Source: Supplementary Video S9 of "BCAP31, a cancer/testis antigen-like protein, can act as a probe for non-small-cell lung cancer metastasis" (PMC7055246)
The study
The authors raise or lower BCAP31, a protein of the endoplasmic reticulum, in human lung cancer cell lines and compare cell movement, shape, growth and signalling with control cells.

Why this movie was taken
It is one of 23 live recordings, one per cell line or treatment. By the order listed in the supplement, this one is ALO: A549 cells stably transduced with lentivirus to over-express BCAP31; its control, ALN', is a separate movie. The cells are unlabelled and imaged by digital holographic microscopy (HoloMonitor M4, 635 nm diode laser). There is no fluorescent marker: grey level shows optical thickness, from 0 (black) to 13 µm (white). Single panel, apparently a tilted 3D view, so the printed 200 µm scale bar may not apply equally at all depths. The methods give one image every 15 min for 96 h, but no clock is printed and it is unsure whether the movie covers the whole period.

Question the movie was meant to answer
How do these cells move, and how do their shape, area and thickness behave over time?

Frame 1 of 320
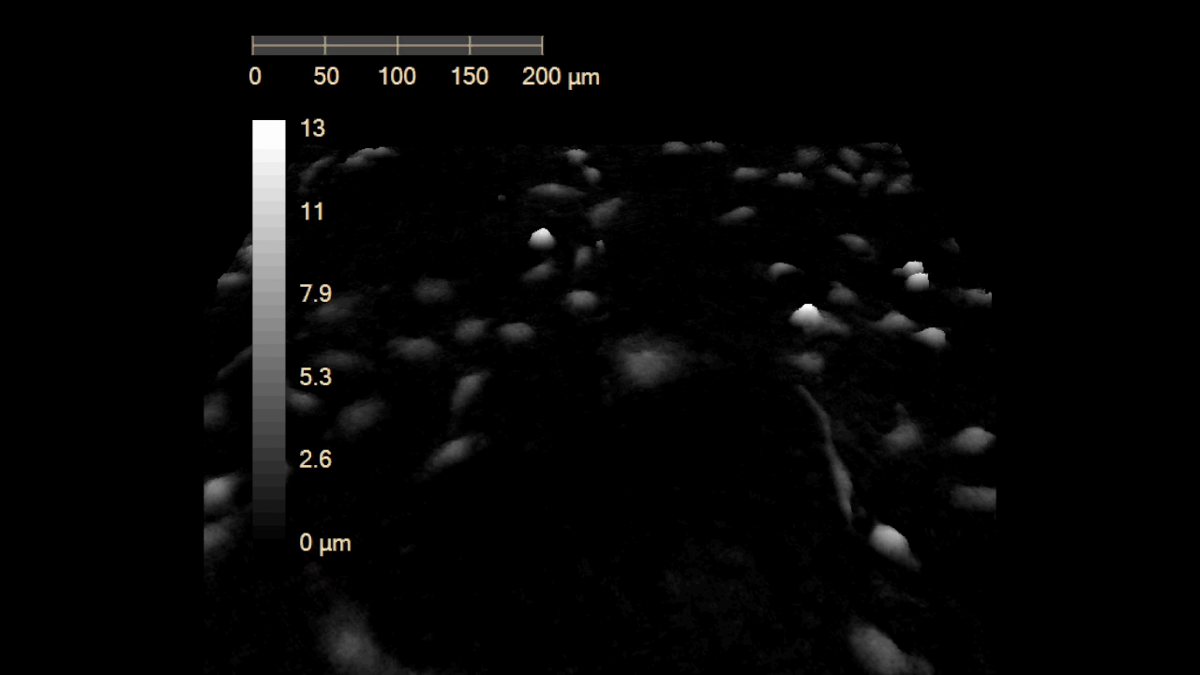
These are A549 cells, human lung adenocarcinoma cells that grow attached to the dish, carrying a lentivirus to over-express BCAP31. This membrane protein of the endoplasmic reticulum helps export and quality-control newly made membrane proteins and takes part in death signalling at ER–mitochondria contacts. An effect on movement would therefore probably be indirect, through surface receptors, adhesion or signalling. Adherent cells generally crawl by pushing out an actin-rich edge, gripping through integrins and contracting the rear; they round up to divide, and also when they detach or die. Optical thickness tracks these changes, although denser cell contents raise it too.

The population is now sparse, with single cells and loose groups separated by bare substrate, so most have room to migrate and divide. Most are attached and spread, forming low mounds thickest toward the middle, probably over the nucleus; one central cell is especially broad and flat. Several elongated cells suggest polarity, and a long, thin process runs up to a compact cell, perhaps a trailing tail or a separate stretched cell. A few cells stand tall and rounded, two of them touching: mitotic cells and new daughters, or poorly attached ones. One frame cannot decide, nor show what BCAP31 does without the ALN' control.

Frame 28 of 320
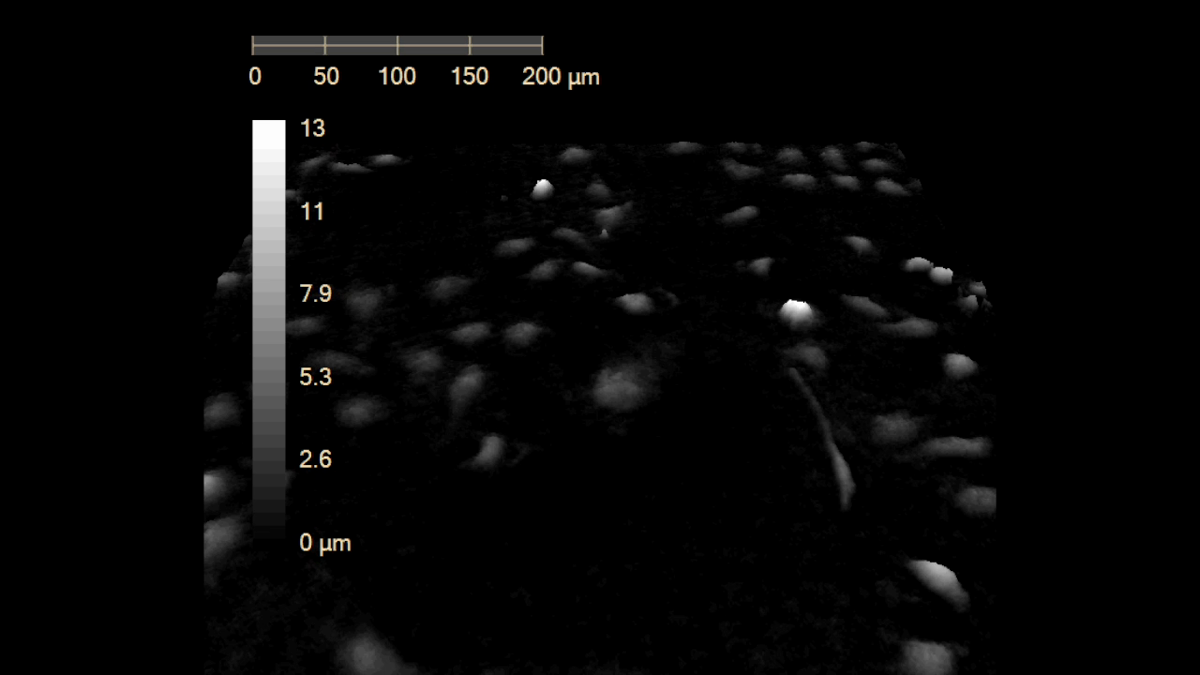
The population is dividing as well as crawling. The tall cell in the upper left group splits into two rounded bodies that soon flatten, as daughters do when they leave mitosis and rebuild adhesions. At the right edge another cell rounds up strongly midway, becomes notched and ends as two lower bodies, so it has probably divided too, although the field edge cuts it. Later, a low, spread cell just behind the first daughters rounds up, probably entering mitosis itself.

By contrast, the tall cell above the long strand stays rounded throughout. Each image is held for about six frames, so at 15 min per image only about 75 min have passed: not long for a mitosis, and poor attachment or death also remain possible. The touching pair slides partly apart and becomes lower while still in contact, consistent with daughters but not proof.

The compact cell below the strand crawls away while the strand stays, so it is not that cell's trailing tail; its swelling near one end suggests a separate, stretched cell, firmly anchored. Elsewhere, one elongated cell shortens and thickens as another lengthens, probably reflecting shifts between contraction and protrusion. None of this can yet be attributed to BCAP31.

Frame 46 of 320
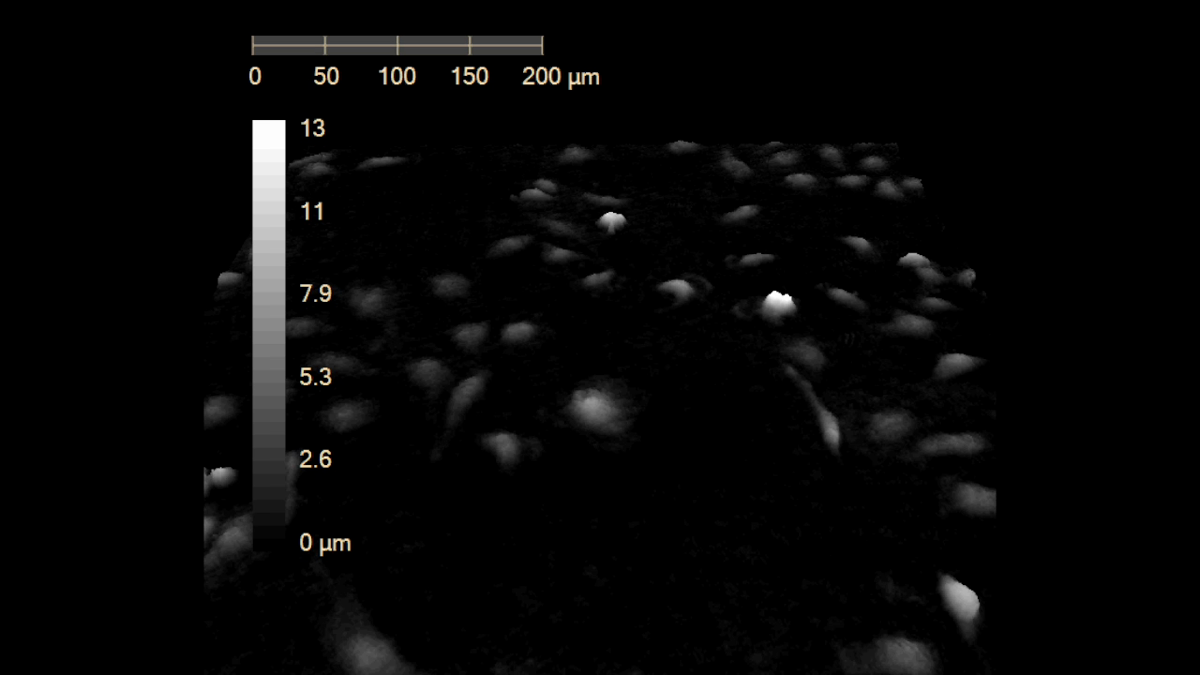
Crawling and division continue, and several cells now show their polarity. The compact cell above the spread central one follows a thin, curved rim, probably a lamella with a ruffled, actin-rich edge. The persistently tall cell also shifts toward a faint crescent on one side, so it is probably attached and crawling. It has now been tall for about 2 h at 15 min per image without cleaving, while the dividing cells split within one or two images of rounding, so an ordinary mitosis is unlikely.

The cell that rounded up earlier gives way to two low, adjoining bodies, supporting mitosis. Nearby, a flat cell abruptly becomes tall and compact by the end, probably entering division, though detachment could look similar.

The broad central cell draws in its thin rear and thickens as its body advances, consistent with actomyosin contraction and release of rear adhesions. The strand-like cell shortens from its swollen end while its other end holds, so contraction has probably overcome adhesion at one end.

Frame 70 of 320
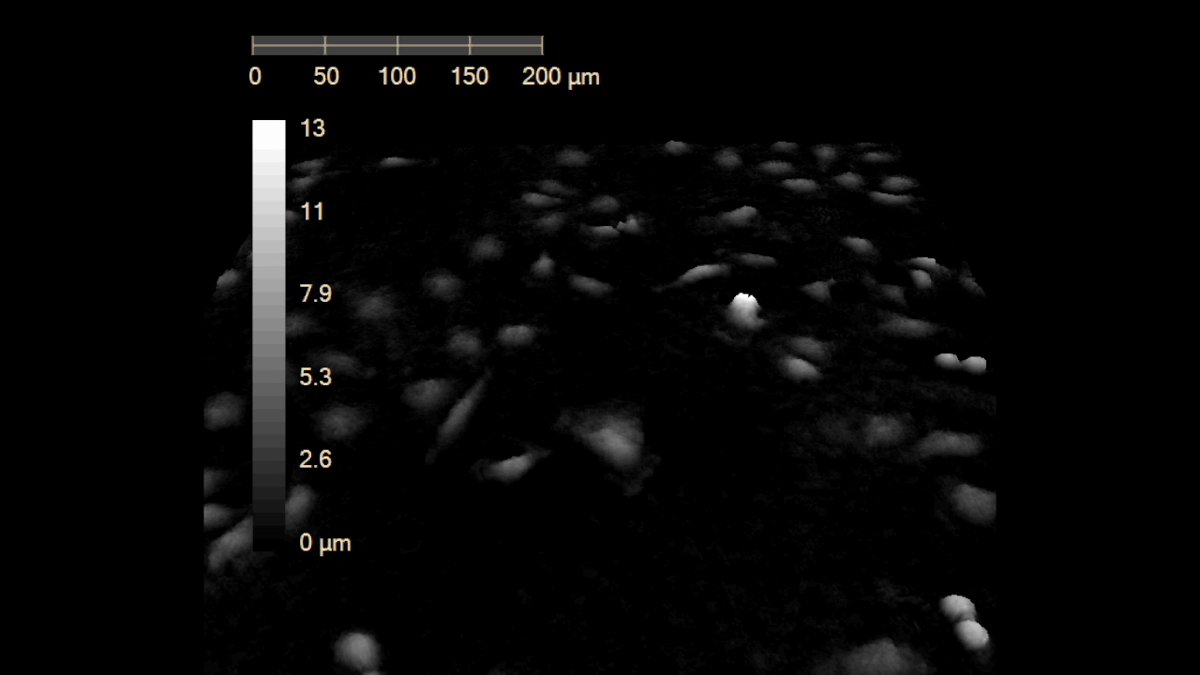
A burst of division runs alongside steady crawling. The cell that had just become tall in the upper left group cleaves into two bodies that then flatten, so it was in mitosis rather than detaching. Two more cells, at the right edge and in the near right corner, round up and split into touching pairs; their daughters are still rounded, having not yet respread. A broad, flat cell near the front also rounds up strongly, then lowers, with a possible second daughter cut off by the field edge.

The curved rim seen earlier did mark a leading edge: that cell moves into the space it covered and now draws out a thin tail. The persistently tall cell advances behind its crescent without dividing, supporting crawling. The broad central cell pushes a thin, ruffled margin toward open substrate and its body follows. The strand-like cell finishes contracting toward its anchored end, becoming compact beside a neighbour, so stretching was reversible.

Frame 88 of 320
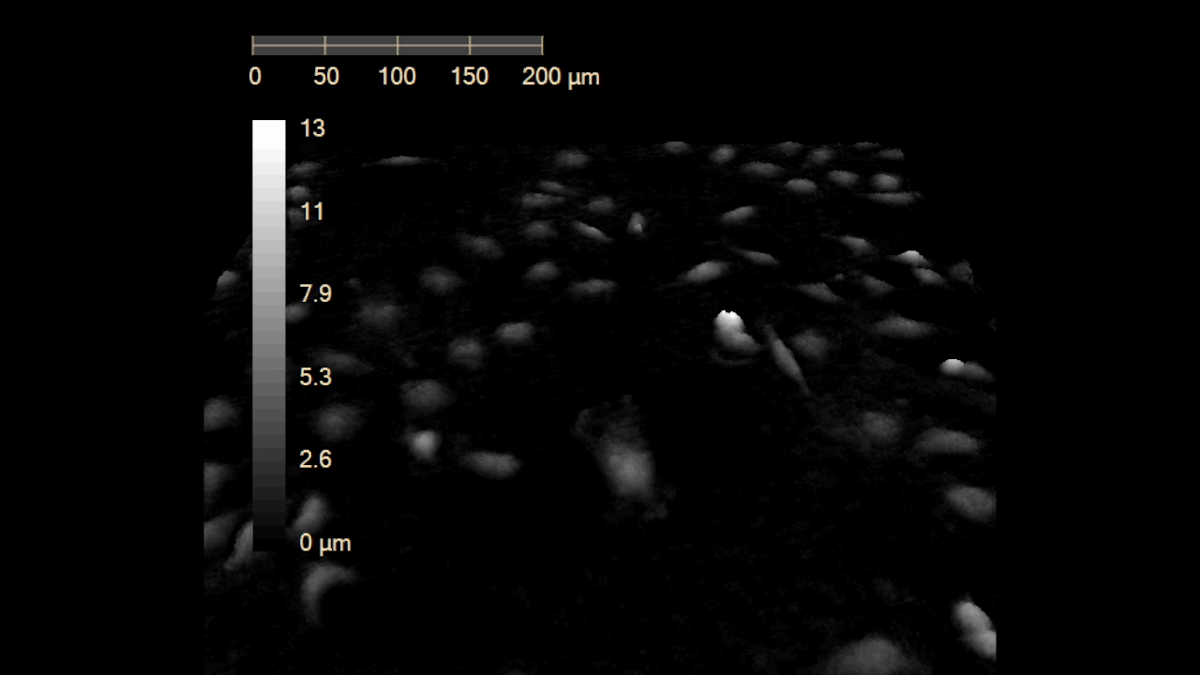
Cells that have just divided are returning to a spread, motile state. The rounded cell near the front flattens early, then crawls farther into the field as a crescent with its convex side leading, a shape that suggests a broad actin-driven front and a contracting rear. At the right edge, one daughter flattens by the end while its sister stays tall, so they are rebuilding adhesions at different rates. The pair in the near right corner remains thick.

The broad central cell keeps moving toward its thin margin: its thick body advances and narrows, leaving a low rear sheet, probably because rear adhesions have not fully released. Beyond it, a compact cell stretches into a spindle, while the spindle on the opposite side shortens steadily and ends tall and compact; it may be entering mitosis or simply retracting. The persistently tall cell shifts slightly with its crescent and becomes two-lobed, so a late division, or an overlapping second cell, is now possible.

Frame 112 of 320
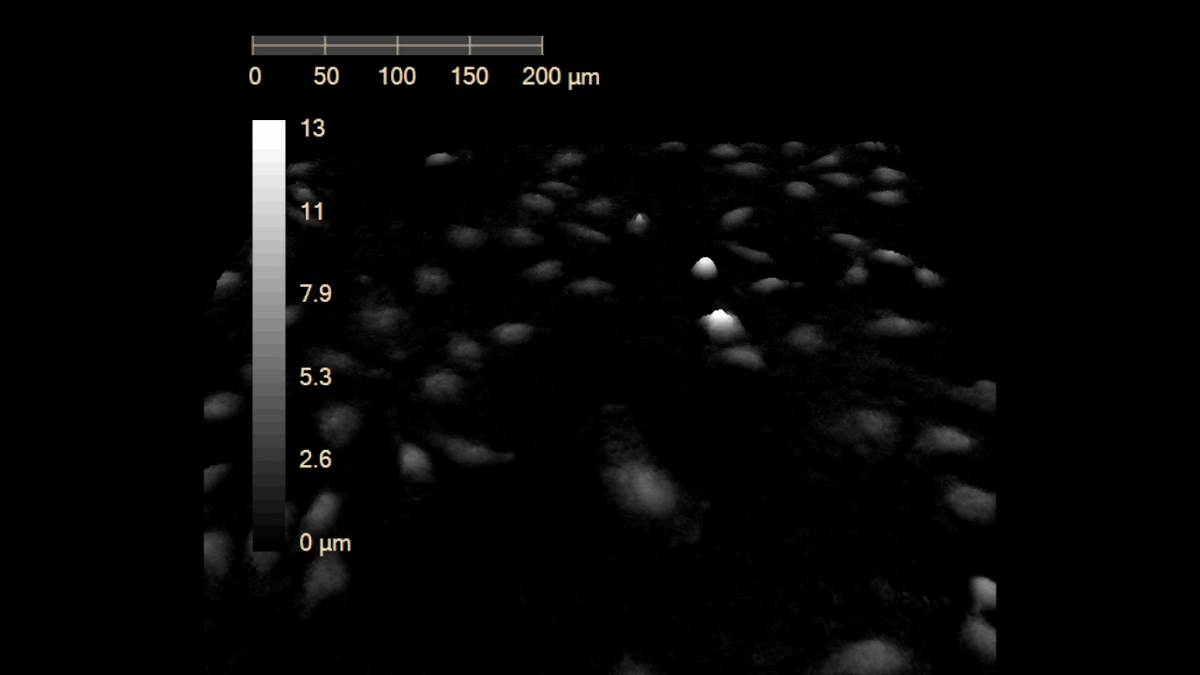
The cells are mostly crawling, by repeated stretching and retraction. The persistently tall cell draws its two lobes into one peaked body, briefly putting down a leg-like process where its crescent was; this weakens the idea of a late division and favours one attached, reshaping cell. The adjacent spindle bends toward it, pulls in its far end and finishes compact beside it, probably by releasing rear adhesions. The broad central cell keeps advancing behind its thin, ruffled front while its rear sheet narrows, so its polarity is persistent.

The cell that ended tall and compact last time was retracting, not entering mitosis: it stretches and flattens again without dividing, while its neighbour lengthens into a tapered spindle. The spindle behind the tall cell does shorten and, late and abruptly, round up strongly, probably for mitosis, although no cleavage is visible. The near-corner daughters draw apart but stay thick. At the right edge, the flatter daughter leaves the field and the tall one follows it to the edge, ending lower against a wide, thin cell whose long, faint process was already lying there; the two are hard to separate.

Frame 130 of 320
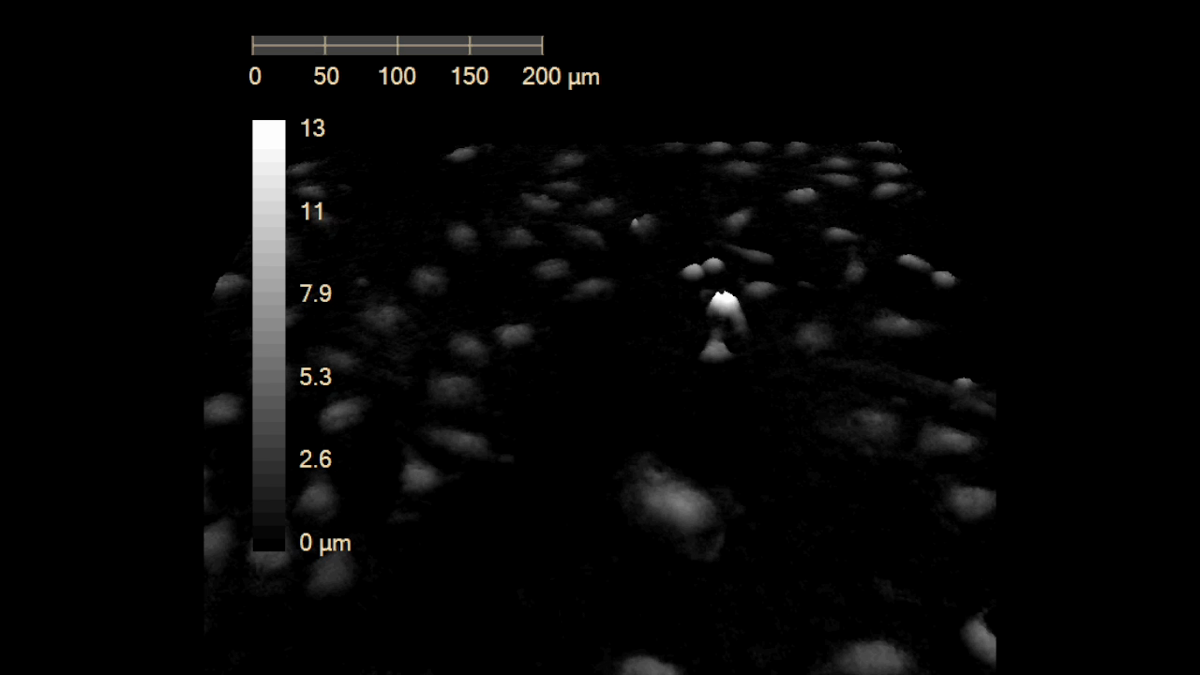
The strongly rounded cell behind the persistently tall one completes division. Early on it becomes two touching, rounded bodies, confirming that its abrupt rounding was mitotic entry. The daughters are lower than their mother, as expected when one cell's volume is shared between two, but have not yet flattened.

The broad central cell now releases its rear. Its trailing sheet first narrows to a small raised tip, then disappears late in a single visible step as the body becomes shorter and broader behind its ruffled front. This supports the earlier idea of lingering rear adhesions: tension probably built up until they gave way.

The tall cell moves back from its neighbour while a thick limb stretches forward on one side. That neighbour draws in its tapered end, rounds up, then sends a narrow extension toward the tall cell; contact is possible but not resolved. This reshaping without cleavage again favours an attached, contractile cell over mitotic arrest. In the near corner, only one of the two daughters remains in view; the other probably crawled out of the field.

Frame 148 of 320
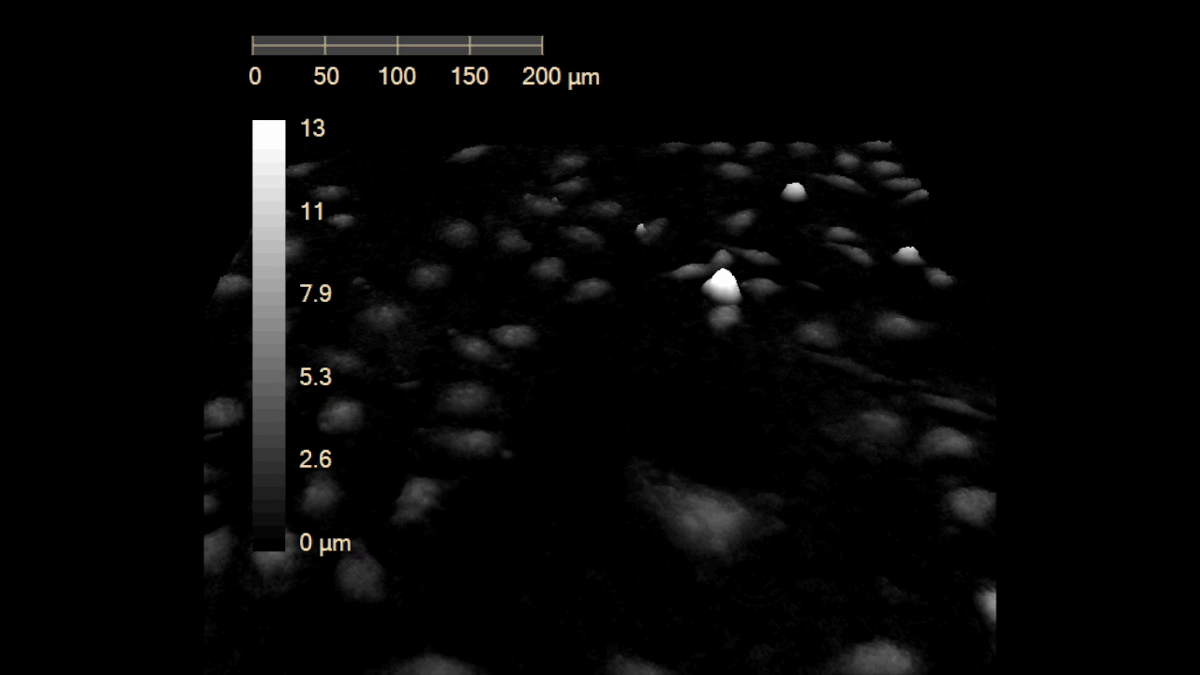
The newest daughters, behind the persistently tall cell, stay rounded at first, then flatten unequally: one spreads into a low spindle and the other forms a smaller mound, partly hidden by the tall cell. This fits mitotic exit, with adhesions rebuilt at different rates. Deeper in the field, another attached cell thickens, then rounds strongly at the end, probably entering mitosis. One of an adjacent pair at the right also becomes tall early and stays so, but has not cleaved, so contraction remains possible.

The tall cell draws in its side limb and ends as a compact peak, while its neighbour retracts and rounds beside it, again remodelling without visible division.

After releasing its rear, the broad central cell flattens and widens toward open substrate, leaving a tapered rear, probably as protrusion and new adhesion outpace contraction. At the right edge, a long, thin process sharpens along with the low body it joins. A small tall bump, perhaps the earlier daughter or the thick part of this cell, moves inward along them, then disappears in one step as the body becomes a low spindle, so it probably flattened in place.

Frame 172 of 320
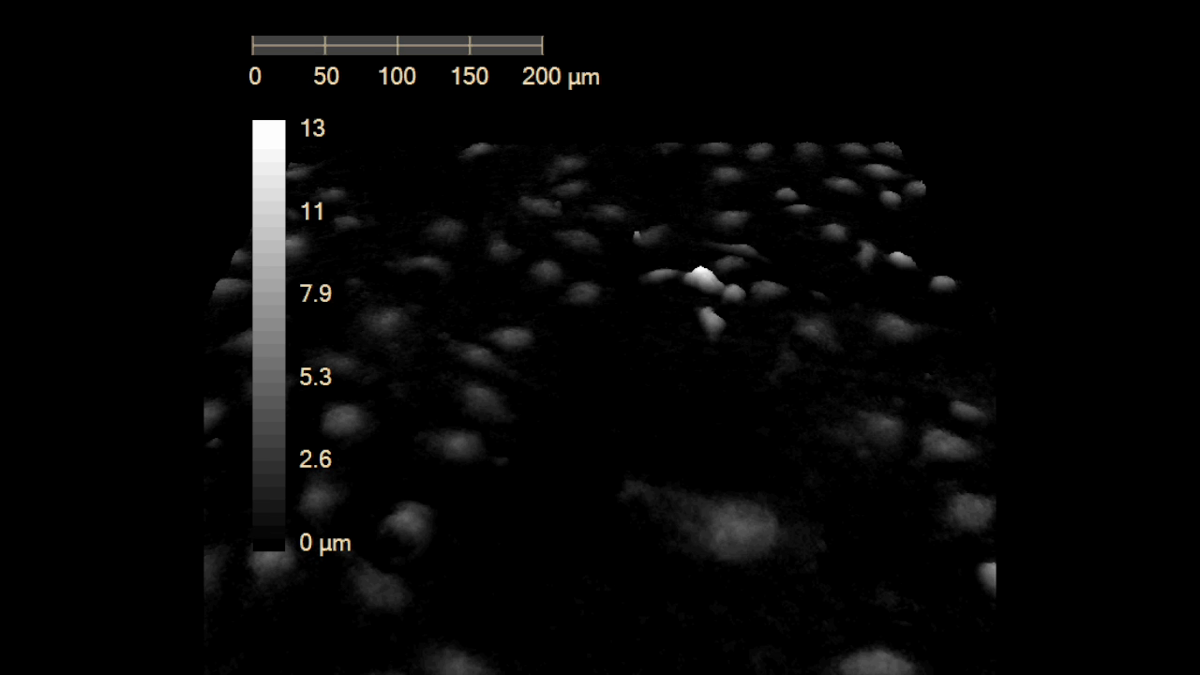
The deep cell that had rounded up completes division: it peaks, cleaves into two touching lobes, then separates into two lower bodies, confirming mitotic rounding. The tall member of the right-hand pair instead lowers and lengthens without cleaving, which favours contraction.

The persistently tall cell stretches sideways and loses height, and a small rounded body separates between it and its front neighbour, which ends apart and tapered. This could be a late, unequal division, but a second cell previously overlapping it is at least as likely, so my earlier reading of one reshaping cell is now doubtful.

The long process at the right fades along its length and its thread disappears, leaving a faint patch at the far end, while the body it joined becomes shorter. Tension probably thinned or broke the process, and the cell pulled back what remained.

The broad central cell advances behind its thin front while its rear stays fixed at the tip, drawing out a new tail: the same stretch that preceded its last rear release.

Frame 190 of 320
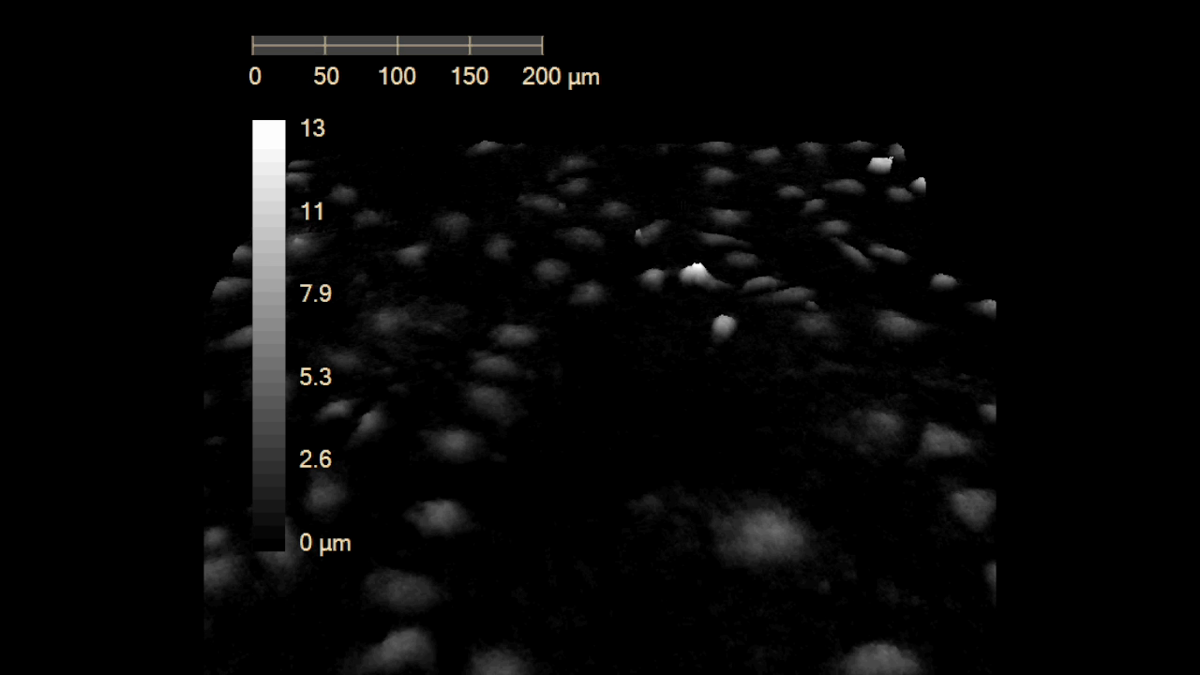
A full division and continued crawling proceed side by side. In the left-hand group, a low cell rounds up strongly, cleaves into two touching bodies, and ends as two separate, lower, slightly elongated daughters, within about 45 min at 15 min per image. The return of adhesion and polarity is therefore quick here. In the far right corner another cell becomes very tall at the end, probably entering mitosis.

The broad central cell thins its tail in a late step to a patch joined to the body by a faint strand, as its body moves forward and widens. The tip itself has not moved, so rear adhesion still holds and continues to act as a brake on its advance.

The persistently tall cell's front neighbour rounds up without cleaving, then lengthens slightly. The small body that separated from the tall cell apparently spreads into a spindle, so it is probably a viable cell, whether daughter or overlapping neighbour.

The faint patch at the right draws into a thin ridge with a faint thread before fading, so my "broken" process may only have thinned.

